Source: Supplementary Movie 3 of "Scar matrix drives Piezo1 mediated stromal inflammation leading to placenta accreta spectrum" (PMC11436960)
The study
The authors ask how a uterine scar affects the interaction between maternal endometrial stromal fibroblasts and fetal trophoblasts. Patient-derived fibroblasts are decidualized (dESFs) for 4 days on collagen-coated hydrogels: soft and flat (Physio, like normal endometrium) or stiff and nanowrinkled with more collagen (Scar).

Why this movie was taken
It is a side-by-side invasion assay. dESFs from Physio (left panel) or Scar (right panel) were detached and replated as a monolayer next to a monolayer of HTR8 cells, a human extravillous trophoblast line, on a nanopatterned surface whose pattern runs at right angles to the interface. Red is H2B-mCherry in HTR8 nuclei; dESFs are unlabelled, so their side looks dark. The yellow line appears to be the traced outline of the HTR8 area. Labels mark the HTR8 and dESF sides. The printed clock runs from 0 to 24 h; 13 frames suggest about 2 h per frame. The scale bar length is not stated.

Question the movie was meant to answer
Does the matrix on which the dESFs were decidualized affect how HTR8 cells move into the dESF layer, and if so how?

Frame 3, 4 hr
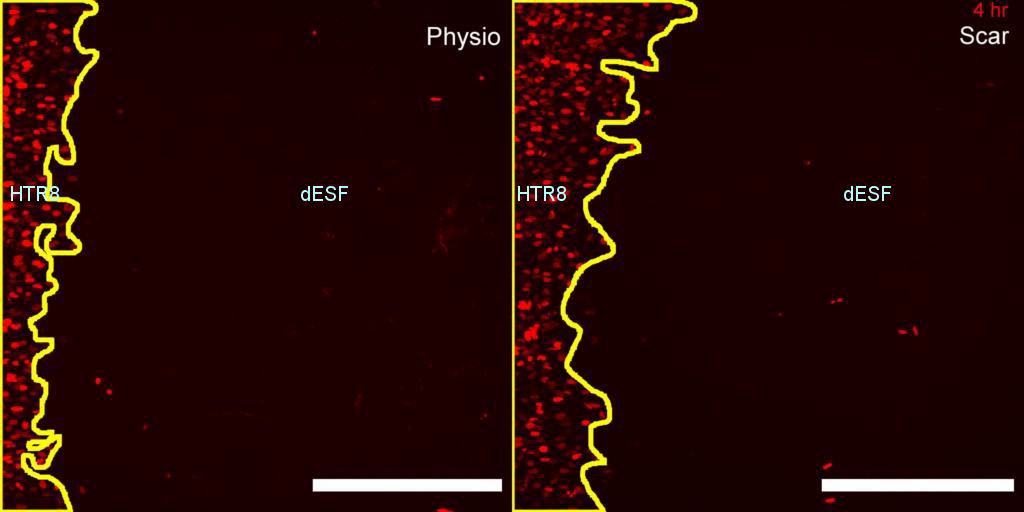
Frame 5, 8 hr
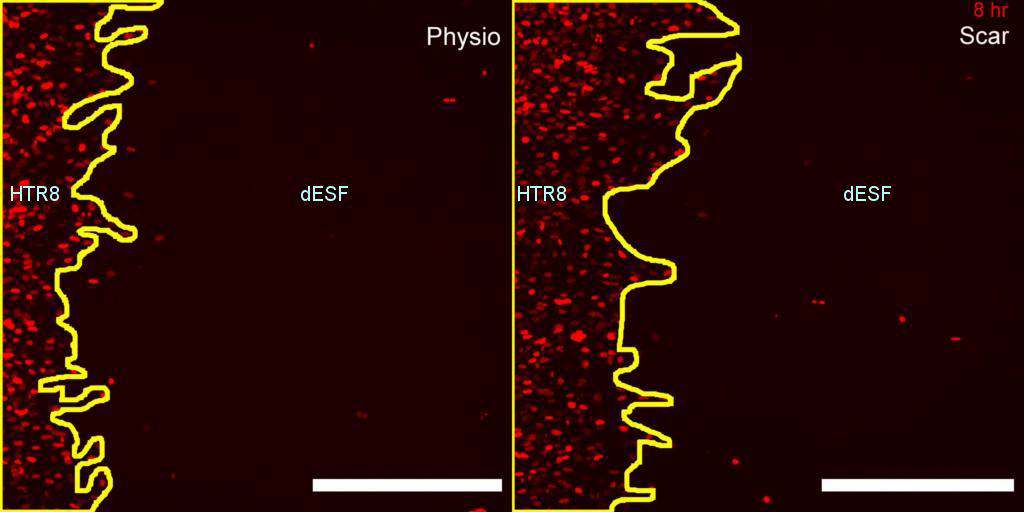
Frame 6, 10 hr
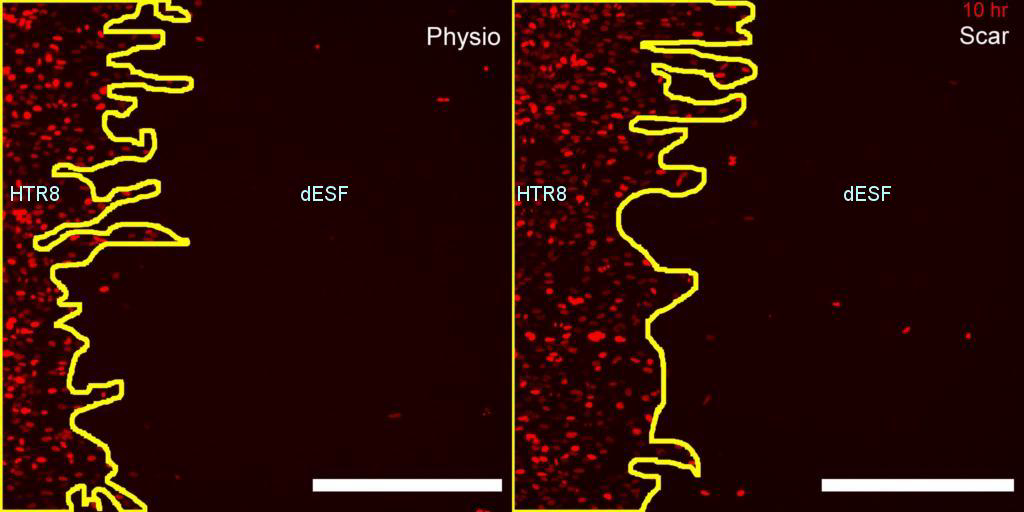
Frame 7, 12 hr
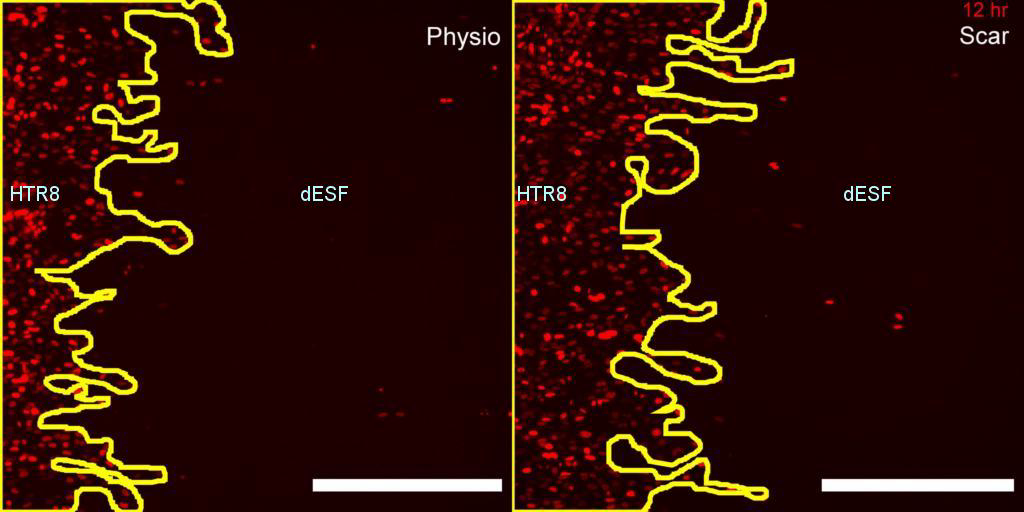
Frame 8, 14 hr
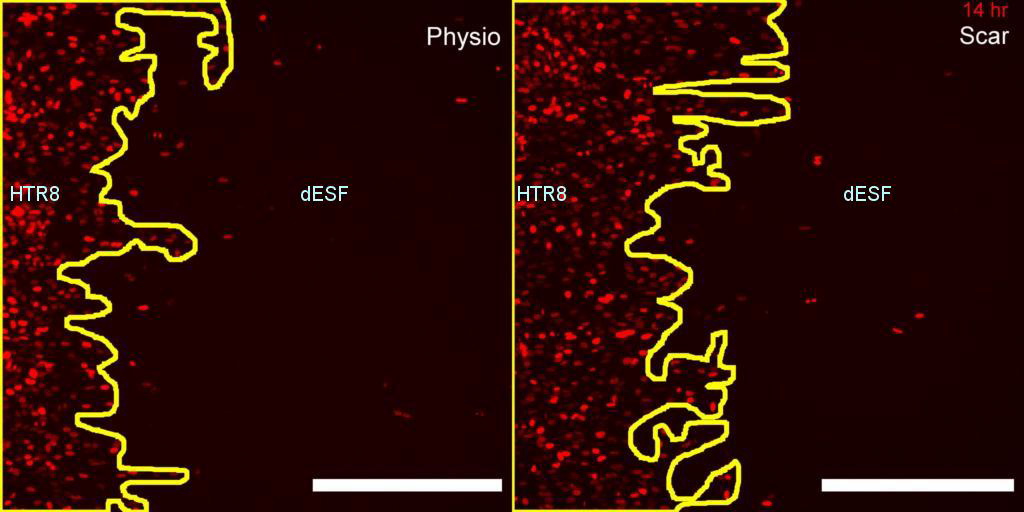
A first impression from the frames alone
The Scar trophoblast sheet may move as a block, with its interior keeping pace with its front, while the Physio interior barely shifts. Seen: a bright group of nuclei sits near the rear of the Scar field at 4 h. A similar group reappears at nearly the same height but deeper in almost every later frame, ending about two thirds of a scale bar further on at 24 h. The bulk front at that height advances by a similar amount, so the gap between clump and front looks roughly constant. The bright clump at the rear of the Physio sheet appears to move little from 12 to 24 h while fingers leave ahead of it. Inference: in Scar the whole sheet flows forward and is fed from behind, while in Physio mainly the edge moves. This would explain why the bulk front differs between conditions more than the longest strand does, and it weakens the idea that Scar's advance is mainly a crowded sheet thinning out. Clump identity is judged by eye across 2 h gaps, and the Physio clump lies near the field edge.

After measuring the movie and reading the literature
Both trophoblast sheets flow, not just Scar's
In this one pair of fields, a bright cell group in the Scar trophoblast sheet does travel forward with the edge, but most of the Physio sheet's interior moves forward too, so "only the edge moves in Physio" is wrong; whether Physio's interior lags further behind its edge is unresolved.

The decisive tests, replicate interfaces and a field that reaches the rear of each sheet, cannot be run: the four other movies opened show spheroids. What follows is one Scar and one Physio field.

The Scar landmark is real. A bright nuclear group moves from 19 to 149 px between 4 and 24 h at nearly constant height, about 0.34 mm. Back-tracking from the last frame finds the same path to 6 h, and its gap to the local front stays near 40 px. Stage drift is unlikely, because other Scar groups move differently in the same interval.

The Physio mid-height clump is nearly still from 14 to 24 h, but does not stand for its sheet. At x 20-50, 5 of 6 Physio row bands advance 30-69 px over 6-24 h; the sixth, which holds that clump, gives 17 px with two intervals missing. Pooled over rows, the interior advances 40 px in Physio and 58 px in Scar, against fronts of 64 and 88.5 px: ratios 0.62 and 0.65. Over 12-24 h at x 50-90 the interiors move 36 and 35 px. Counts rise 3.3- and 3.7-fold at interior densities mostly near 5 per 1000 px2, so neither sheet mainly thins. Inflow and division were not separated.

Several measurements go the other way. Row-wise interior/front ratios over 6-24 h are below 0.5 in 4 of 6 Physio rows and in 0 of 6 Scar rows. Pooled ratios over 16-24 h are 0.39 against 0.67 at x 20-50, and 0.68 against 0.94 at x 50-90. Tracks ending 90-140 px behind the front moved 15 px in Physio (4 of 6) and 34 px in Scar (7 of 13) over 12-24 h. Both Physio clumps fell behind their fronts, and the Physio rear became denser. A steeper fall-off behind the Physio front therefore stays open, at about one in three; "only the edge moves" does not.

The paper reports greater Scar advance as invaded area and fork depth, and velocity for spheroids. I found no interior profile of this assay. Sheets carrying their interior landmarks forward are known in MDCK monolayers, and tissues displacing one another in collisions. Left as new is a small case: interior flow in both HTR8 sheets.

Seen: the clump paths, the Physio interior's motion and larger Scar displacement. Untested: any cause, and whether fibroblast matrix history sets the depth gradient. Replicates with wider fields and shorter intervals would decide.

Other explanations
1) Strong form of the first reader: Scar flows as a block, Physio moves only at its edge. For: 1 of 1 Scar clump keeps its gap, while 2 of 2 Physio clumps fall behind their fronts. Against: 5 of 6 Physio rows move at least 30 px; Scar is not a block either, since at 4-6 h lower clumps jump about 21 px and a top group about 5 px. 0.05.
2) Weak form: motion falls off more steeply behind the Physio front. For: row-wise 6-24 h ratios, pooled 16-24 h ratios, matched-depth tracks, rear crowding in Physio. Against: pooled 6-24 h and 12-24 h ratios; matched-depth ensemble over 12-24 h, 6.0, 5.0, 4.3 vs 7.5, 6.5, 6.0 px per interval, which is no lower in Physio once divided by front advance. One field each, tracks selected by success. 0.35.
3) Thinning drives the Scar advance. For: rear-band density 6.9 to 5.1. Against: area grows 4-fold and counts 3.7-fold. The reader's rejection is fair, but Physio counts also rise 3.3-fold. As main driver, 0.1.
4) Division supplies much of the added cells. Rear flux times density gives only about a third of the nuclei added over 12-24 h in both (inference). Likely a contributor in both; not tested. This does not exclude 1 or 2.
5) Stage drift: groups in the Scar panel move by different amounts in one interval, and the two dESF-side nuclei seen do not share the jump. 0.03.
6) The Scar clump is different nuclei each time: back-tracking follows the same path, but shape changes. 0.07.

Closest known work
Nearest: PMC5990758 (passages opened): MDCK monolayers; coherent motion over millimetres, density features carried at the local sheet velocity, bulk velocity set by density. Same: interior landmarks move with the sheet. Differs: free space, no stroma, no scar comparison.
PMC9276766 (passages opened): colliding monolayers displace one another down density gradients, with PIV of interior flow. Differs: epithelial lines, no dESFs.
PMC12373941 (passages opened): same assay with HTR8 and stromal fibroblasts, scored by extent and forks. Differs: no interior flow in the passages read.
PMC7498264 (abstract only): interior patterns depend on initial tissue size.
PMC11436960 (source): greater HTR8 advance on Scar.
Left as new: only that interior flow occurs in both HTR8 sheets of this assay (one field each), which I did not find plotted.

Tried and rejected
Single-window PIV: only 10-32% of windows beat the null at 2 h spacing, and the density-threshold front failed; both dropped. Replaced by correlation maps averaged over rows, and the yellow trace as front. The Scar 4-6 h ensemble peak is ambiguous (1 px, bootstrap 0-18), so sums start at 6 h. Matched-distance ensemble over 4-12 h: Physio 4.5, 5.0 and Scar 12.5, 10.0 px per interval in the two nearer bands; this goes against my reading, but Physio windows were sparse and the value disagrees with the fixed-x result for Physio (9, 8, 5, 8). Band x 90-150 in Physio has a bootstrap range of 26-92 px over 12-24 h, too wide to use. First drift check spoiled by labels and compression blocks, redone with few objects. The traced front is uncertain where late yellow loops cross, and masking the line lowers nuclear counts. Ratio intervals were not bootstrapped jointly with the front.

